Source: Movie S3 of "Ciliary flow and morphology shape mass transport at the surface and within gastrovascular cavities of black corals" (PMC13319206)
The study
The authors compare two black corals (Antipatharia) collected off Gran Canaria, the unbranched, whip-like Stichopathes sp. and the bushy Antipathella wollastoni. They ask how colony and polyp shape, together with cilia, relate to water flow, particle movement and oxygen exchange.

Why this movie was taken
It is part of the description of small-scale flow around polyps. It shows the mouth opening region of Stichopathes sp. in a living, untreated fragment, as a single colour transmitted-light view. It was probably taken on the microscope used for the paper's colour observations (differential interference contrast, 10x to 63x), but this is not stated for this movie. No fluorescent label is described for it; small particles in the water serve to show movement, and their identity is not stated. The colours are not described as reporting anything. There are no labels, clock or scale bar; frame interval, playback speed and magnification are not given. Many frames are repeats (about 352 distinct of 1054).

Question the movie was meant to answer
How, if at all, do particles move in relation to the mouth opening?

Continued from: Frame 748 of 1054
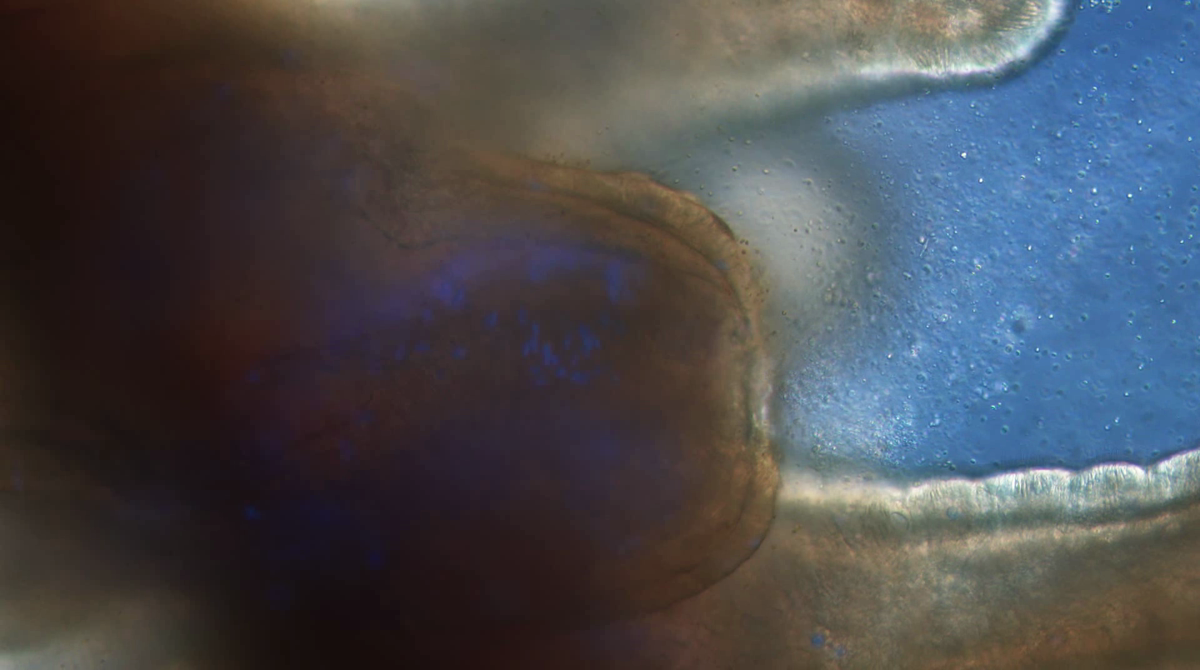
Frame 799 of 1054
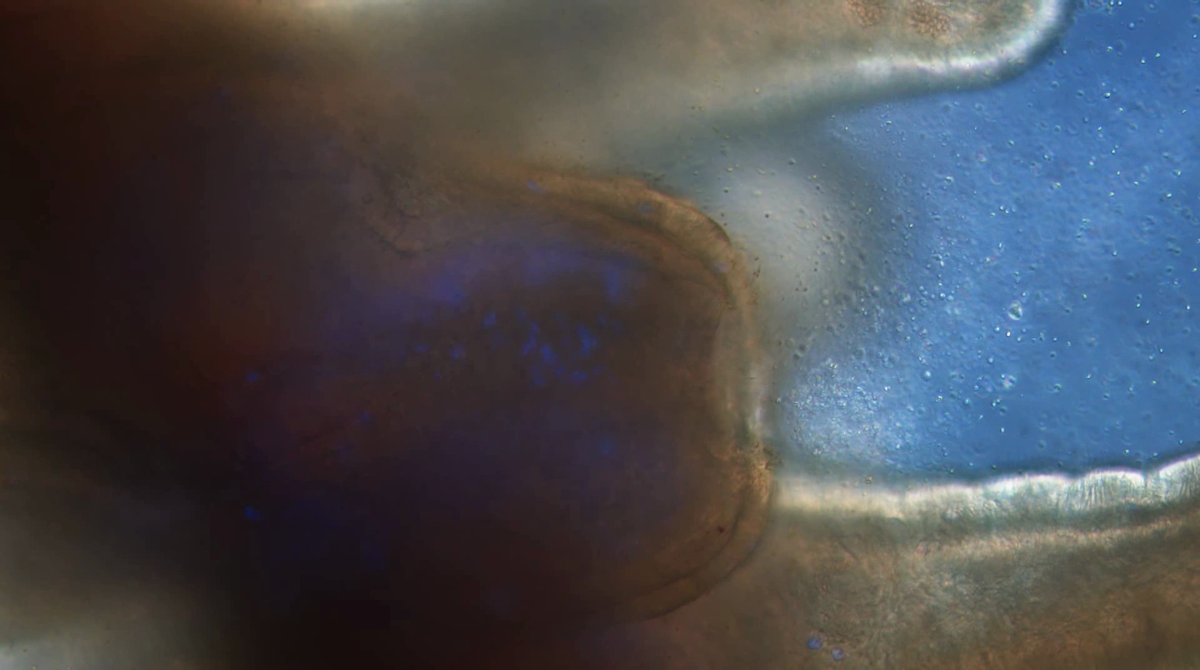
The polyp continues to let material out at the same place. A round dark grain sits just off the pale lip at about frame 781 and travels away by the end of the interval, outward and toward the upper tentacle, with smaller grains around it. The belt moves at a steady, modest pace, slightly slower than just before, and none of it reverses. After so many releases from one short stretch of rim, expulsion through the mouth is the most economical reading; cilia on the lip could help to carry grains off once they are out.

Farther out, the larger grain moves almost straight toward the upper tentacle, leaning only marginally back toward the cone. The water there still turns along the tentacle and leaves past its tip, so it is swept away rather than shown to recirculate.

The larger grain sharpens into a rounded, tapered body, still consistent with a cell or protist that is carried without evident swimming. The lip's inner contour and the upper tentacle's dark granules change with focus, so neither shows mouth opening or contraction.

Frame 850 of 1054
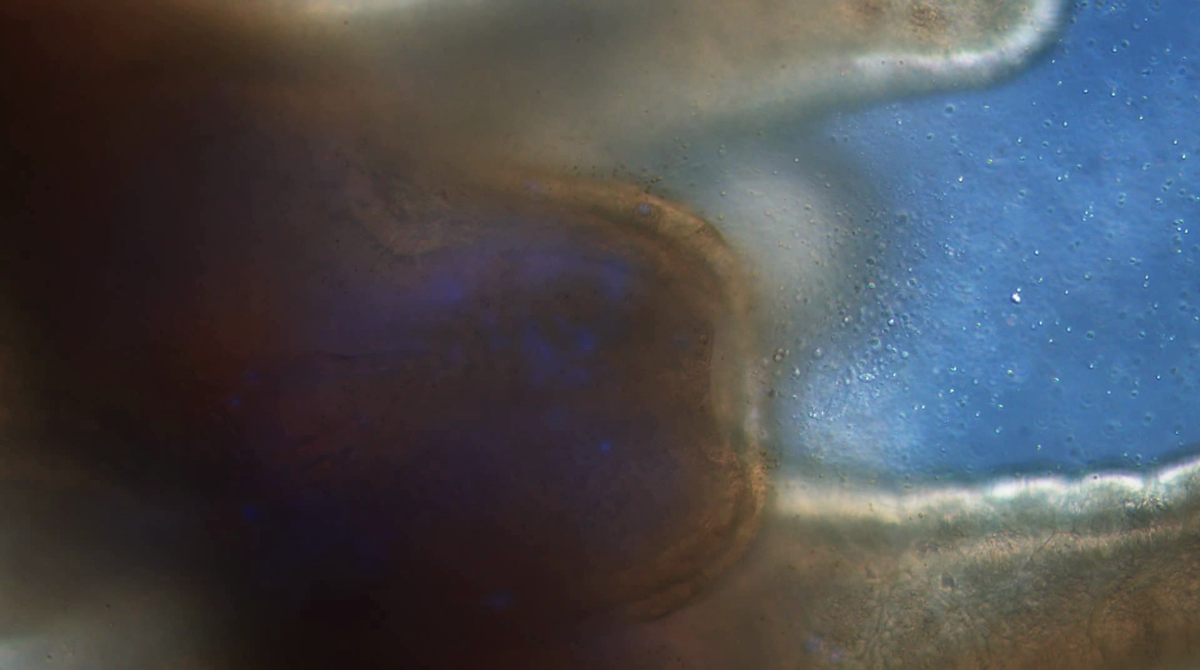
The polyp is expelling material in plain view at its lip. From about frame 825 a dark grain and small groups of rounded bodies lie over the pale stretch of the cone's rim; over the next frames they cross its edge and stand clear in the water. They move together in roughly the same direction but keep their own spacing, while the rim beneath them stays put. Refocusing alone could make them appear, but it could not carry them off the lip.

The grains spread and slow once outside, and the belt ahead keeps its modest pace. The open water still flows toward and past the upper tentacle, now near its slowest. The larger grain goes that way at an even pace, its earlier lean toward the cone gone, so no recirculating loop is supported.

Release through the mouth, probably with pharyngeal cilia pushing the material along, fits this best. As focus shifts, the larger grain shrinks to a compact bright body with a tiny companion speck, so its internal structure may be partly a defocus effect. The granular patch loses its fine texture as coarser grains become visible over it.

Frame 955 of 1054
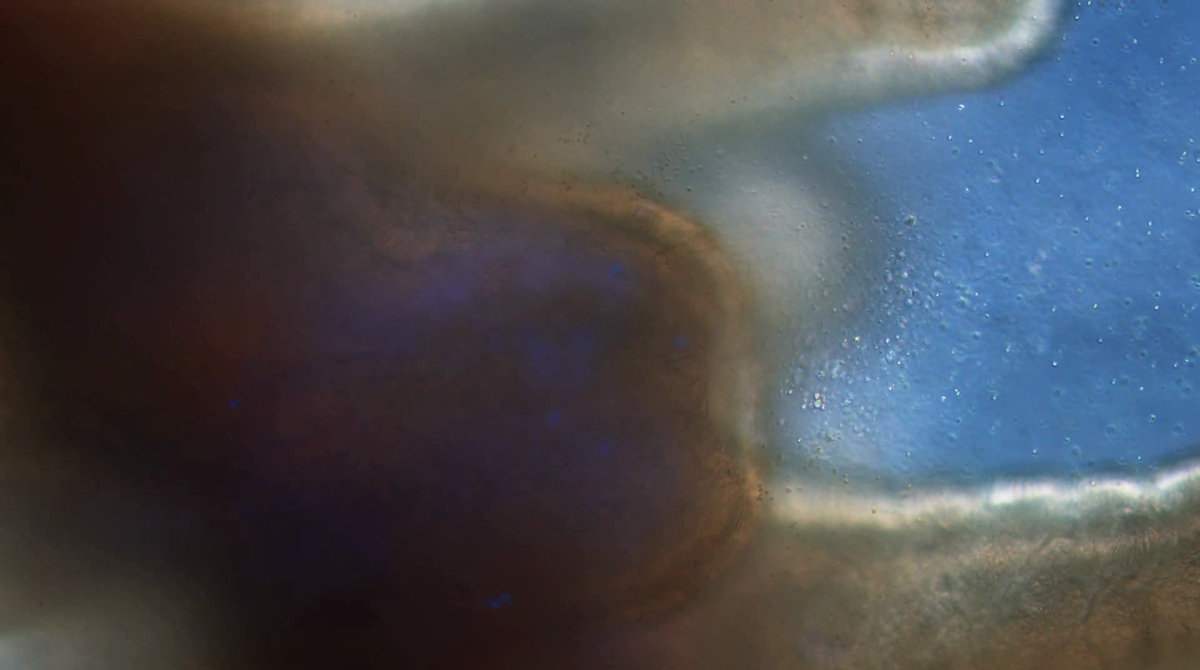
The polyp expels a compact clump whole. At about frame 881 a loose group of rounded bodies shows over the pale lip; it sharpens as it crosses the rim, is clear of the tissue by about 900, and then coasts outward, slowing. Focus is nearly steady through this, and the rim hardly moves, so the clump has really travelled. Its parts stay together, which suggests binding by mucus or another sticky matrix. Waste or undigested remains leaving the gut cavity would look like this, although the contents are not identified.

Other grains fan out from the same short stretch of rim, and several move through the area of the granular patch, so its visible grains are now largely mobile. In stony corals cilia carry particles toward or away from the mouth as a feeding and cleaning mechanism (PMC7200650); here they probably act in the pharynx or on the lip, but no beat is resolved.

Farther out, the larger grain advances at an even pace toward the upper tentacle and now leans away from the cone. A dark grain closer to that tentacle only creeps, perhaps because it lies nearer to tissue. No grain moves inward to the mouth, and the cone shows no clear contraction.

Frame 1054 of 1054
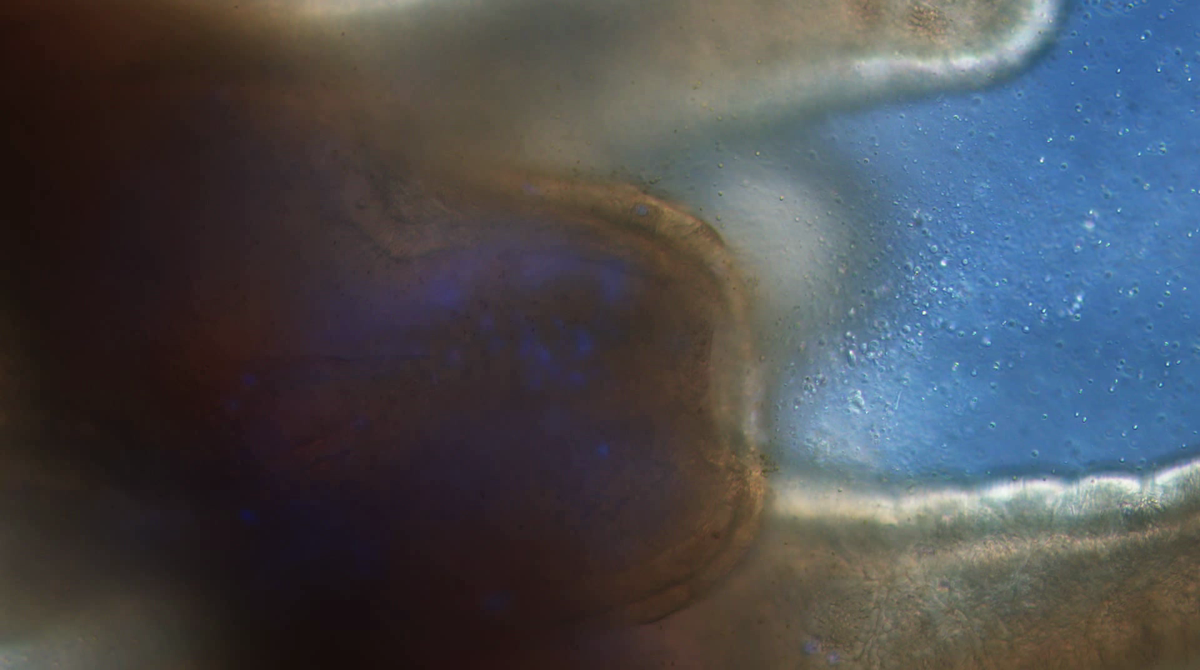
The polyp ends the movie still ejecting material. At about frame 989 another group of rounded and dark bodies shows over the pale lip, crosses the rim within some twenty frames and drifts outward as a loose cluster. The clump released earlier lies farther out, pushed ahead and losing its sharp outline. All of this comes from the same stretch of rim, so net outward transport through the mouth is the best-supported reading. It would clear waste and spent water; pharyngeal cilia are a probable drive, but muscle pressure in the gut cavity remains possible.

The open water speeds up while release at the rim does not. The larger grain moves about twice as fast as in the interval before, outward and toward the upper tentacle, and a second small group keeps pace on a parallel path. The wider current therefore has a drive of its own, perhaps cilia on the tentacles or water moving through the dish. The dark grain nearest the upper tentacle barely creeps, as expected where tissue slows the water.

The cone holds its shape, and its sharper inner contours and the tentacle's bumps come with refocusing. The passage inside the lip and the beating cilia are not resolved, and no grain enters the mouth.

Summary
A black coral polyp exchanges food, water and waste through one mouth on its oral cone. In stony corals, surface cilia carry particles toward or away from the mouth (PMC7200650), while muscles can also move water in the gut cavity. The movie has no clock, so times are frame numbers.

Two movements run together. The open water drifts throughout toward and past the tip of the upper tentacle, never stopping. Separately, particles leave one short, pale stretch of the cone's rim in episodes. A release already under way at frame 1 fades by about 100 and nearly stops until about 220. It resumes at about 230 and surges from about 365 to 580, when grains a little way out move about three times as fast as just before and spread in a wide fan. It then slackens to a lower rate that continues to the end, with clumps leaving the lip around 623, 830, 890 and 995.

The cone and tentacles do not visibly contract. Their small common shift by the end is much less than the particles' travel.

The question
Particles move away from the mouth region, and the movie answers the question well. The clearest evidence is in frames 365 to 580, when tracks fan out from the rim without reversal, and in frames 825 to 850, 881 to 915 and 989 to 1013, when dark grains and clumps lie over the pale lip, cross it and stand clear in the water. Grains leave fast and slow as they spread, as from a small outlet. Only slack water low between the tentacles creeps slightly toward the cone early on, and the larger grain leans back briefly around 655 to 799; no grain enters the mouth and no loop closes.

Ejection through the mouth is therefore the best reading. The opening itself and the passage inside the lip are not resolved, and ciliary beating is not visible, so the drive remains unknown. Without an interval or scale, absolute speed cannot be given.

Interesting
1. The outflow comes in episodes: fading, nearly stopping, surging and then trickling, while the wider drift goes on. The polyp may empty its gut cavity in bouts, by muscle or by changing ciliary drive. I am confident of the episodes, unsure of their cause. Timed recordings at fixed focus, comparing untreated, cilia-inhibited and relaxed polyps, would separate these.

2. Material leaves partly as compact clumps whose parts stay together outside. Mucus-bound waste or food remains is likely, but confidence is low. Collecting clumps after feeding with labelled prey, and staining mucus with lectins, would test this.

3. The upper tentacle contains a compact group of dark granules near its tip, which persists through refocusing. They could be pigment, gland-cell granules, stored food or symbiotic algae. Their presence is fairly certain, their identity is not. Sections of tentacle, electron microscopy and chlorophyll fluorescence checks would distinguish these.

